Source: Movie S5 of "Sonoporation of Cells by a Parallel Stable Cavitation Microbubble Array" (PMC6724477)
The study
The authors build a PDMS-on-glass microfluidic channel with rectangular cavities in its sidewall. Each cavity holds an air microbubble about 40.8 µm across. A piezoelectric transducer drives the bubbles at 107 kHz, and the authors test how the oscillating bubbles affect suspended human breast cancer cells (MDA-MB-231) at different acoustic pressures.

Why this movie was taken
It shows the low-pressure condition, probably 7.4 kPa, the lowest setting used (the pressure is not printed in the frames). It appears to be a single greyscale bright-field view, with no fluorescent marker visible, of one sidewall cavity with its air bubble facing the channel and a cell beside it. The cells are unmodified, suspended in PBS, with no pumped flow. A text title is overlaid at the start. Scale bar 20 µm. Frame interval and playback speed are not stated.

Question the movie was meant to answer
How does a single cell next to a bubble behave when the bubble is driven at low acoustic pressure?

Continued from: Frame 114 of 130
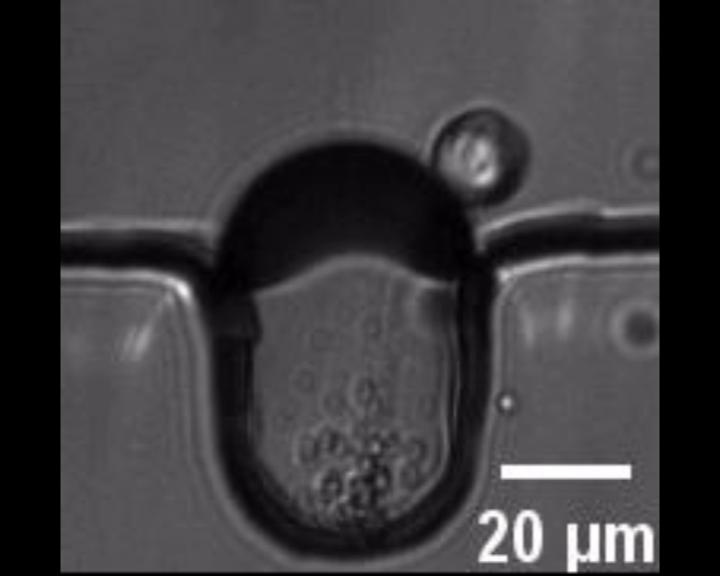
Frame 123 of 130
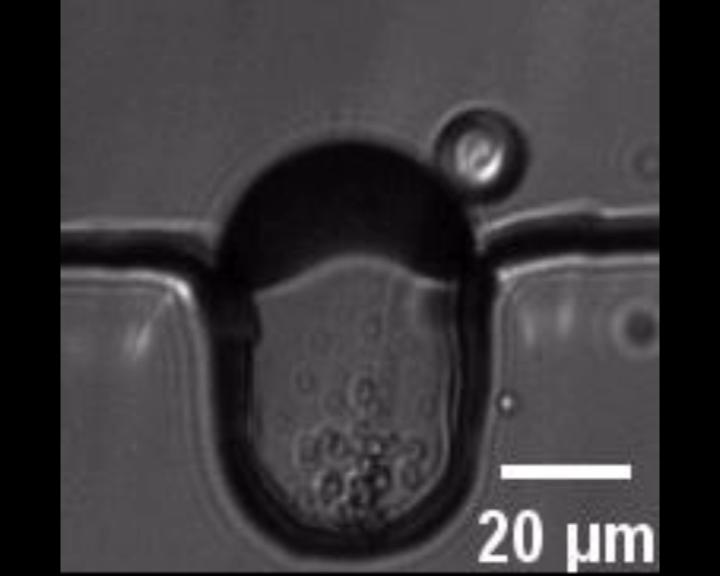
The cell is probably slightly out of round, and the streaming torque keeps carrying its uneven side past. The outward bulge from the last note is gone in the next view, returns two frames later as a flatter, faintly angular outline with a broad grey zone on the channel-facing side, then disappears again. A bulge that reverses and recurs this way argues against swelling or a growing bleb and supports an uneven shape tumbling, perhaps with an off-centre nucleus. Brief elastic deformation of the cortex or a tilt could look similar.

The rhythm changes again. The two-frame beat of the grey band runs on to about frame 116 and then breaks down, with the band strengthening and fading over several frames. The speed or axis of the spin has probably drifted, perhaps as the cell settled differently in the uneven streaming.

Inside, lobes give way to a crescent-edged patch, then a rounder, ring-like one, and finally a ring beside an intense crescent facing down the bubble's flank, as different organelles probably cross the focused light. By the end the cell is compact and round, still held at the bubble's shoulder, and the bubble's outline is steady. The cortex therefore shows no lasting deformation under this weak drive, although membrane permeability remains untested here.

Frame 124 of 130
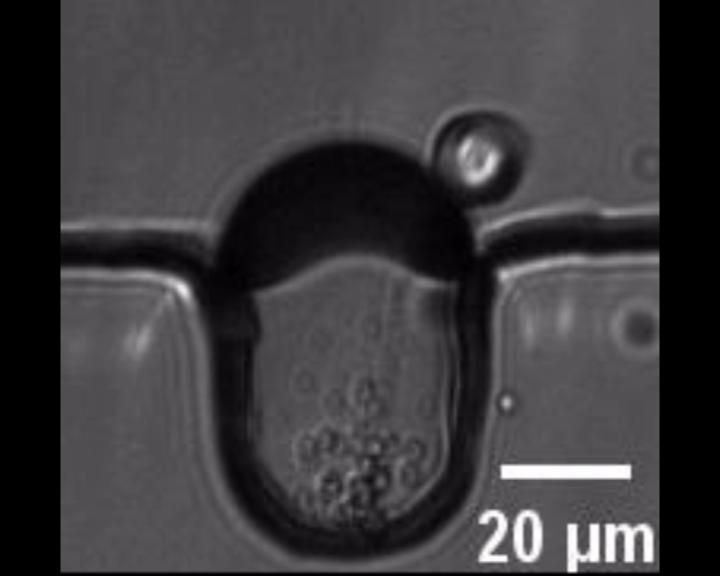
The streaming torque appears to bring an uneven side of the cell round again, since a channel-facing bulge that was absent in the last view is back after a single step. The side facing the channel, away from the bubble, extends by a few tenths of a micrometre and looks faintly angular, with a grey zone replacing its dark rim. The bright patch also sits slightly closer to the bubble.

The edge resembles that at frame 114, but the interior does not: the intense crescent has given way to a more evenly lit ring around a dark centre, with none of the lobes seen then. The cell is therefore probably in a different orientation, so it may have more than one uneven side, or a tilt may produce this edge at several angles. A small rise or brief elastic stretching of the cortex could look alike, and these scattered returns give no period.

The cell remains held at the bubble's shoulder. Such bulges have reversed before, so this one is weak evidence for swelling or a bleb.

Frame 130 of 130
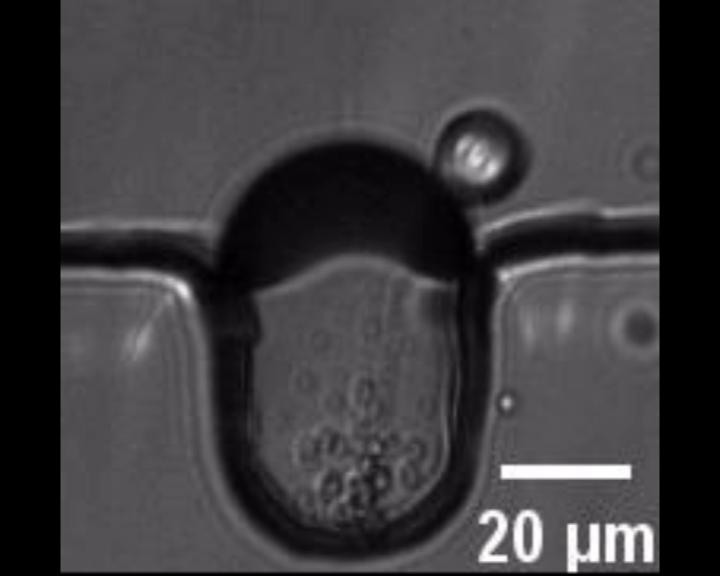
The streaming torque keeps tumbling the cell to the end of the movie, and its uneven side seems to swing from channel to bubble and back. The channel-facing bulge and grey zone shrink over the next two views. A blurred grey edge then appears on the side nearer the bubble's crest, and a weaker channel-side bulge returns before the final view is compact and round. A slightly elongated cell or an off-centre nucleus carried round would do this, though a rocking tilt would look similar, and the spacing of the returns is too irregular to give a period. Inside, a ring gives way to crescent-edged patches, branching lobes and finally slanted stripes, probably as organelles cross the focused light.

Across the movie, the cell stays at the bubble's shoulder and shows no lasting swelling or bleb. Weak driving therefore seems to hold and rotate the cell without gross cortical failure, but bright field cannot show whether small pores opened.

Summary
A rounded MDA-MB-231 cell, about 15 µm across, stays at the shoulder of a sidewall air bubble throughout. The frame interval is unknown, so times are frame numbers, and frames 1–30 are one still view under the title. Secondary radiation force probably draws the cell to the bubble, while microstreaming drags unevenly on its surface and supplies torque. Neither force nor flow is measured here.

From frame 31 the cell's internal pattern changes at every step while the cavity texture stays fixed. The cell is therefore probably turning, partly out of the image plane, with its cytoskeleton carrying organelles round. A grey band inside its channel-facing rim recurs about every three frames near 64–70, then in every second frame from about 73 to 116, after which the rhythm breaks.

A slight channel-facing bulge or angular edge comes and goes (frames 52, 84, 90, 94, 114, 117 and 124), suggesting an uneven cell tumbling. The centre only wobbles, by about half a micrometre between views. The mean radius shows no trend and no bleb or lasting swelling appears, so the cortex shows no gross failure.

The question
The movie answers partly. Next to the weakly driven bubble, the cell appears to rotate in place without being pushed away or visibly damaged. Changing interiors with little displacement support this. So do returns of nearly the same view (31 and 41, 76 and 80, 90 and 114) and the long two-frame alternation. The title "Cell rotation" agrees, but it is the authors' label. In other work, oscillating sidewall bubbles attract and spin HeLa cells (PMC4814581).

The true rate cannot be read, because so few views per cycle leave the number of whole turns between frames unknown. No single in-plane turn links successive views, so axis and direction also stay open. The pressure is not printed and no sound-off period is shown, so the movie alone cannot show that weak driving causes the turning. Bright field also cannot show whether the membrane became permeable. A companion movie labelled 64.1 kPa shows fluorescence rising in a cell beside the bubble after about 3 s, but nothing here makes that test at low pressure.

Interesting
The spin may change speed or axis. The shift from a three-frame to a two-frame rhythm, and its loss after frame 116, is clear in the band, but its cause is a guess: sparse sampling cannot separate speeding up from slowing down. High-speed imaging during small pressure steps would test whether streaming sets the rate.

The cell may be mechanically lopsided. The grey band fades on the channel side as the side nearer the bubble's crest lightens (frames 95–97 and 111–113), and similar bulges recur. An off-centre nucleus or uneven shape could do this. Confidence is moderate, since tilt or height changes look similar. Nuclear and membrane dyes with fast volumetric imaging would test it.

The cytoplasm may turn with the cortex as one body. Interior and outline return together at 76 and 80 and at 90 and 114, which churning contents would rarely achieve; confidence is moderate. The crescent is a poor marker, as it stays on one side and is probably focused light. Tracking surface beads and labelled mitochondria together, with and without actin disruption, would separate whole-cell rotation from internal flow.

The cortex may tolerate repeated loading because rotation spreads shear around the cell. The absence of lasting swelling is fairly certain at this resolution; the protective role is a guess. Comparing free and tethered cells under equal streaming, with calcium and propidium iodide reporters, would reveal mechanical signalling and pores.

